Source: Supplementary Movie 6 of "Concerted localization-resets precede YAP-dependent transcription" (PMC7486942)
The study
YAP is a transcriptional regulator that can be in the nucleus or the cytoplasm. The authors use CRISPR to tag the cells' own YAP gene with eGFP and film where the protein is in single living cells, mainly in the breast epithelial line MCF10A, under various conditions.

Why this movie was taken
It extends the single-cell imaging to a different, non-transformed cell type, H1 human embryonic stem cells carrying the YAP-eGFP knock-in. No drug or stimulus is mentioned for this movie. It is a single grey panel: brightness reports YAP-eGFP. The magenta dotted outline most likely marks the nucleus of one followed cell, as the matching figure outlines the nucleus with a dashed line. In that figure the culture is very dense, and the authors measured only nuclear intensity because cytoplasmic intensity could not be estimated reliably. The printed clock runs from 0 to 840 min over 43 frames, so about 20 min per frame. Scale bar 10 µm.

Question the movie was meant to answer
How does the YAP signal in the nucleus of an individual stem cell behave over several hours, steady or changing?

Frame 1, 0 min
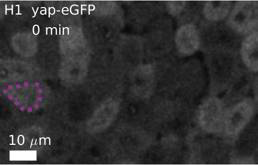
These are H1 human embryonic stem cells packed into a dense sheet, each making YAP-eGFP from its own YAP gene, so brightness follows the native protein's level and location. YAP has no DNA-binding domain; in other work it enters the nucleus and partners mainly with TEAD factors to switch on genes for growth and survival. The Hippo kinases LATS1/2 phosphorylate YAP and favour its retention in the cytoplasm, while cell contact, spreading and actin tension tune that balance. Because YAP shuttles continuously, nuclear signal reports a balance of import, export and total protein, and the movie asks whether one cell holds that balance steady without any stimulus.

At the start, the neighbours are not in one common state. Several hold YAP modestly enriched in round or oval nuclei about 10 µm across, some with dark holes that are probably nucleoli, which exclude YAP in other cells (PMC6035388). Elsewhere nuclei barely stand out, so YAP there is more evenly shared or scarce, though some nuclei may simply lie out of focus. The followed cell, at the edge of the field, belongs to the YAP-containing group: its outlined nucleus is about as bright as the better-filled neighbouring nuclei and well above the dim areas beside and below it. Crowding alone has therefore not emptied YAP from every nucleus, including this one.

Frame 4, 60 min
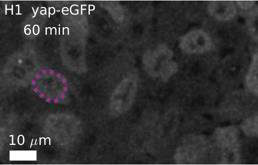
The stem cells are rearranging inside the crowded sheet, and the followed cell still holds much of its nuclear YAP, with a modest decline under way. Its nucleus travels about 10 µm, roughly one nuclear diameter, inward from the field edge over the hour, and its outline goes from tapered to a fuller oval. The two nuclei in the middle of the field move a similar distance the same way, but the neighbour just beside the followed cell barely moves, so this is probably cell motility and jostling rather than stage drift alone. The outlined nucleus stays brighter than most of its flanks, but its signal above the darkest background falls by roughly 15% after 20 min. Export or cytoplasmic retention may be starting to gain on import; movement and a fuller nuclear shape bring no extra YAP in.

One central nucleus gradually stands out better from its surroundings and becomes lobed. YAP may be accumulating there, or the nucleus may be rising into focus; with one focal plane and no nuclear marker, the two cannot be separated.

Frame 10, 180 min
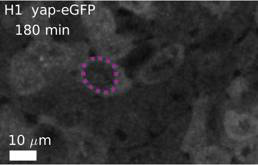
The followed stem cell loses YAP from its nucleus over about 100 min. The interior, still well above the dim field at 60 min, falls steadily at 80 and 100 min, is low by 120 min and lowest at 160-180 min, when it is a dark oval beside a brighter cytoplasmic crescent. Its signal above background drops to roughly 35-40% of its starting value. The rest of the sheet holds its brightness, which argues against bleaching or a general loss of focus, though a vertical shift of this one nucleus could contribute. Export or cytoplasmic retention probably now outweighs import, and the crescent fits redistribution within the cell better than loss of all its YAP. The nucleus also moves about 20 µm and rounds up again after elongating, while the cell above closes in against it. Increased contact or lower tension could activate LATS, but the decline starts before the closest crowding, so cause remains open. The nuclear profile broadens as YAP falls, so some dilution is possible.

In the middle of the field, bright compact bodies and granules appear at 80-120 min, then mostly fade or disperse. They are probably fragments of dying cells. The earlier lobed nucleus lay close to one granule cluster and is no longer recognisable by 100 min, so its shape may have marked early apoptosis rather than YAP import.

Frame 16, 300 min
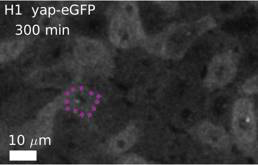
The followed stem cell refills its nucleus with YAP. The outlined nucleus stays a dark oval to about 200 min, while the brighter cytoplasmic crescent shifts around it and fades; from 220 min its interior rises at every step, and by 300 min it has regained roughly two thirds of the YAP signal it lost. The field as a whole barely brightens, so import probably overtook export in this cell, and the low state was temporary. The nucleus also moves about 12 µm, turns from round to wedge-shaped to angular, and its profile shrinks by about a quarter, so compression concentrating the protein or a new focal level could contribute, although the gain in signal is larger than the loss of area. Small bright specks inside the outline from 240 min could be granules or debris over the nucleus, and are too small to account for the general rise.

Neighbours still differ. Several near the opposite edge now show bright oval nuclei with dark, probably nucleolar, holes, while an elongated cell between them and the followed cell keeps a dark nucleus within brighter cytoplasm. This favours cell-by-cell control over a dish-wide signal.

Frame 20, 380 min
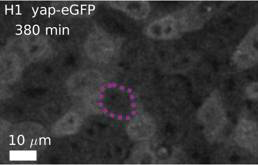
The followed stem cell loses nuclear YAP a second time. The level reached at 300 min slips through 320-340 min, and by 360-380 min the nucleus is again clearly dark against the brighter signal beside it, with its YAP signal above background roughly halved. The refilling was therefore real but short-lived: export or cytoplasmic retention again overtook import within about an hour. Neighbours keep their brightness, so bleaching is not the cause, though a vertical shift of this nucleus could contribute.

The nucleus also travels about 12 µm and turns from angular to a fuller oval, so relief from squeezing does not bring YAP in; YAP falls as the profile broadens, as in the first dip. Meanwhile a neighbour moves up against it, yet both this neighbour and the tapered cell on the other side remain brighter, with dark holes that are probably nucleoli. Close contact alone cannot set YAP here; each cell's tension, Hippo activity or total YAP probably matters.

Below that neighbour, a small round body inside a dark ring is clear by 360 min, possibly an engulfed or shed cell fragment.

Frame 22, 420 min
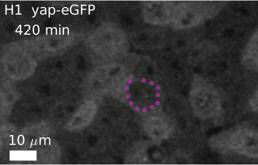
The followed stem cell keeps nuclear YAP low as it moves, so the dip seen at 380 min is now a sustained state rather than a flicker. Its nucleus travels about 9 µm in 40 min and rounds up slightly, yet its interior stays dark. Import has evidently not overtaken export or cytoplasmic retention. The small bright cells beside and below it shift about 6 µm in roughly the same direction, while the cell above moves much less. This suggests local sliding or pushing within the sheet, perhaps with some drift.

The touching neighbours stay brighter throughout, which again argues against contact alone setting YAP. One caution on my earlier notes: the brighter zone lies on only one side of the nucleus and merges with the adjacent cell, while the other side is nearly as dark. It may therefore be that neighbour's YAP, so low total YAP in the followed cell could explain the darkness as well as nuclear exclusion.

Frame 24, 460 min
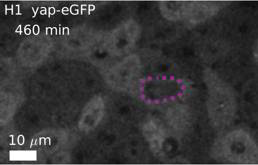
The followed stem cell keeps YAP low while its nucleus is reshaped. The nucleus lengthens from nearly round, about 12 µm across, to an oval of roughly 16 by 9 µm and moves another 7-8 µm. Its interior may be slightly lighter by 460 min, closer to the dim surroundings, but the gain is too faint to call renewed import. Stretching or squeezing can favour YAP entry in other cells; here a marked shape change brings no clear rise, so Hippo retention or scarce total YAP probably still limits it, although tilting of the nucleus could also change its outline.

The cells beside and below it travel the same way, while one near the opposite edge moves against them, so the sheet is shearing rather than only drifting. Two neighbours that held distinct YAP-bright nuclei, one just below and one ahead of the followed cell, become more diffuse. They may be evening out YAP between nucleus and cytoplasm, but loss of focus is equally plausible. The small ringed body persists and moves along with them.

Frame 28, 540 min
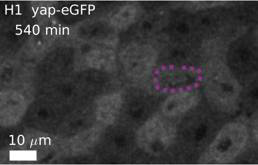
The followed stem cell is regaining nuclear YAP while its nucleus settles rather than continuing to deform. Its interior brightens stepwise from 480 to 540 min, so that by the end its signal above background is well over half as strong again as at 460 min and close to several of its flanks. The sheet brightens only slightly over the same time, and a YAP-bright nucleus nearby keeps a steady level, so illumination or display does not explain the rise; import probably exceeds export again. The nucleus drifts about 7 µm in 80 min, slower than before, and stays a flattened oval of similar size throughout, so neither a change in outline nor concentration by shrinkage accounts for the gain.

From 500 min small dark patches show inside it. If these are nucleoli, they stand out because YAP is filling the nucleoplasm around them.

The neighbour just below shows a distinct YAP-bright nucleus with a dark, probably nucleolar, hole again from 480 min. Its diffuse look at 460 min was therefore probably loss of focus, not YAP evening out. The followed cell remains dimmer than it, so the difference between the two persists but narrows. The ringed body stays with the next cell below, pressed against or inside it, which keeps engulfment possible.

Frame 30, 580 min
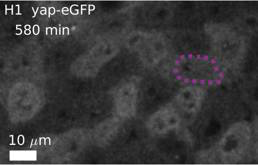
The followed stem cell starts moving faster again, while its nuclear YAP levels off after the rise of the previous two hours. Its nucleus travels about 8 µm in 40 min, mostly after 560 min, and widens slightly to roughly 17 by 10 µm. Its interior at 560-580 min is about as bright as at 540 min and more even, with a dark spot near one end that is probably a nucleolus. Import and export therefore look close to balanced, with clearly more YAP in the nucleoplasm than in the earlier dips. The nucleus remains dimmer than several nearby YAP-bright nuclei.

Most neighbours move a few micrometres in a similar direction, while the large cell near the opposite corner moves less, so collective sliding probably adds to any stage drift. Nucleolar holes sharpen in several bright neighbours, most likely as their nuclei shift through the focal plane. The ringed body is no longer distinguishable beside its cell; it may have been degraded or left focus, so engulfment remains unproven.

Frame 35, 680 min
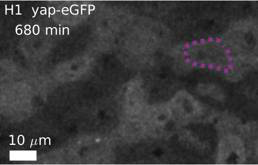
The followed stem cell holds its nuclear YAP level while neighbours deform it. Its interior stays within a few per cent of its 580 min brightness and close to the signal on either side, so YAP is roughly evenly shared rather than excluded. Between 620 and 640 min a smooth, dim, rounded domain nearly 20 µm wide takes shape just below it, with no distinct nucleus inside. The YAP-bright cell beside that domain narrows along its edge, and the followed nucleus stretches diagonally. The domain is no brighter than the other dim stretches of the sheet and far below the YAP-bright cells, so it is probably a YAP-poor cell, or a gap between YAP-richer ones, moving through focus; nothing shows a YAP-rich cell rounding up to divide. By 680 min it has lost its round outline and a small brighter oval lies there, most simply another cell or nucleus coming into the plane.

The followed nucleus returns to a wedge without a clear YAP change, so being stretched and released draws little YAP in or out. At 660 min a slightly brighter wedge beneath it is probably its own cytoplasm. Many neighbours' nuclei blur by 680 min, most likely from focus. The ringed body reappears at 600-640 min, so its absence at 580 min was probably focus, not degradation.

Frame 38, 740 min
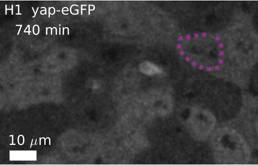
The followed stem cell keeps its nuclear YAP steady, at nearly the level it has held since 560 min, while compact YAP-bright bodies appear suddenly in the sheet. At 700 min a body of about 9 by 11 µm lies roughly 15 µm from it, and a second, elongated one and a third sit near the opposite edge; none was visible at 680 min. By 720 min the nearest has shrunk to roughly 8 by 5 µm with one pointed end, and it stays that way. Such fast condensation concentrates protein and could mean apoptosis or extrusion, but several bodies arriving in one step also fits a shift of the focal plane onto rounded or overlying cells, and without a death marker these cannot be separated. A smaller bright body nearby at 720 min fades by 740 min, perhaps a fragment.

The followed nucleus moves only about 2-3 µm and fills out from a wedge to a broader, rounded shape. Its interior is close to the median of the sheet, with a dark, probably nucleolar, spot at 740 min, so neither broadening nor the neighbour's condensation visibly moves YAP in or out.

A smooth, dim, rounded domain is again clear below it at 720-740 min, as dim as other YAP-poor stretches of the sheet, and is probably a YAP-poor cell or gap shifting through focus.

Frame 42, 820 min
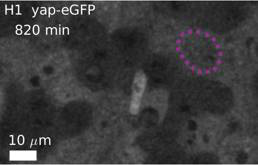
The followed stem cell keeps a steady nuclear YAP level as its nucleus grows in profile: it moves only 1-2 µm, passes through an oval and a wedge, and rounds up to about 17 µm across by 820 min. Its interior stays as bright as at 740 min, near the middle of the range around it, with a dark, probably nucleolar, spot. The profile enlarges by about a quarter with no fall in mean signal, so YAP in the nucleoplasm is not simply being diluted; import may be keeping pace, or the nucleus may be flattening or presenting a wider section. Rounding does not raise the concentration.

The bright neighbour makes death by condensation less secure. Rather than shrinking or fragmenting, it stretches from about 8 to 16-18 µm by 780 min, looks like a dimmer, thin strand with a wider foot at 800 min, and is a straight, bright rod again at 820 min, about 4 µm wide with dark spots inside. It is probably a YAP-rich cell or nucleus squeezed between neighbours and shifting through focus, though a dying cell being squeezed out remains possible.

To one side of it, where a bright speck lay at 740 min, a round body within a dark ring is clear by 820 min, perhaps an engulfed fragment.

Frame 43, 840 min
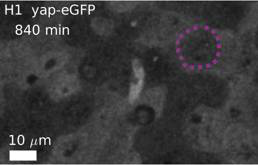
The followed stem cell abruptly loses nuclear YAP signal in the last 20 min. Its nucleus moves only about 1-2 µm and stays round with a similar profile, but its interior, steady for over four hours, darkens to roughly 60% of its previous signal above background, a depth similar to the earlier troughs. Brighter signal lies along its upper side and flanks, and the rest of the sheet changes by only a few per cent. If that flanking signal is its own cytoplasm, export or cytoplasmic retention has overtaken import; one frame cannot exclude a vertical shift of this nucleus.

The YAP-rich strand nearby bends and gains a notch but stays bright and unbroken, which fits a squeezed cell better than one fragmenting. A round body in a dark ring sharpens beside its lower end, and two small bright specks appear above, possibly fragments.

Over 14 h, this cell's nuclear YAP was not fixed: it began moderately high, fell by 160 min, rose to 300 min, fell again by 360-420 min, recovered by 560 min, held level to 820 min and dropped at the end. In the first seven hours YAP tended to be lower when the nuclear profile was broader, but later the profile grew without a fall, so shape alone does not set it and the driver remains open.

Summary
YAP shuttles between cytoplasm and nucleus. In other work, Hippo kinases favour its cytoplasmic retention, while nuclear YAP works with TEAD factors to switch on genes. In this dense H1 sheet, neighbours hold different YAP balances from the start: some have bright nuclei with dark, probably nucleolar, holes, others nuclei that barely stand out. The followed cell starts among the YAP-containing nuclei. Its nuclear signal begins to fall after 20 min and reaches a trough at 160-200 min, at roughly 35-40% of its starting level above background. It regains about two thirds of that loss by 300 min, falls again to a second trough at 360-420 min, climbs back by 560 min, holds nearly level to 820 min and drops in the last frame. Meanwhile the nucleus ends about 70 µm from where it began, partly through sheet sliding or drift, and repeatedly changes shape. Nearby cells slide past one another, and fragments at 80-120 min suggest some died.

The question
The followed cell's nuclear YAP changes over hours without any added stimulus: two dips, a recovery after each, a plateau of more than four hours, and a final drop. Compare 20 with 160 min, 160 with 300 min, 300 with 420 min, 420 with 560 min, and 820 with 840 min. The brightness of the rest of the sheet stays flat or creeps up, and a YAP-bright neighbour stays steady from 420 to 640 min while the followed nucleus refills, so bleaching or illumination cannot explain this. The two dips are unequal in timing and the plateau is long, so there is no regular rhythm. With one focal plane and no nuclear marker, vertical shifts of this one nucleus could produce part of the change, and one cell cannot show how common it is. In mouse embryonic stem cells, sporadic nuclear YAP pulses averaging about 1.5-fold and 2.4-2.7 h were seen in 36-51% of differentiating cells but only 11% of naive ones (PMC10616176); the rise and fall around 300 min has a similar timescale.

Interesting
Nuclear size and YAP are linked only at first. Through 420 min the nuclear profile tended to be broader when YAP was low, as dilution or flattening might predict; in fibroblasts shape change and YAP localization are also coupled (PMC6035388). But signal times area still roughly halves in each dip, and from 560 to 820 min the profile grows by about a third with no fall in mean signal. Dilution alone is therefore unlikely; I am moderately sure, since the outline gives a section and not a volume. Z-stacks with a histone marker and a cell-cycle reporter would test this.

Touching neighbours keep different YAP levels for hours, clearest at 360-460 min. Cell-specific Hippo activity, tension, YAP abundance or differentiation state could explain it. I am fairly sure of the difference, unsure of its cause. Staining the filmed cells for total YAP, phospho-YAP and OCT4 would help.

Several YAP-bright bodies appear at once at 700 min; one condenses, then lengthens into a strand, and round bodies within dark rings appear near cells. These may reflect squeezing, extrusion, engulfed fragments or a focal shift; confidence is low. Membrane, caspase and lysosome reporters in 3D could distinguish them.

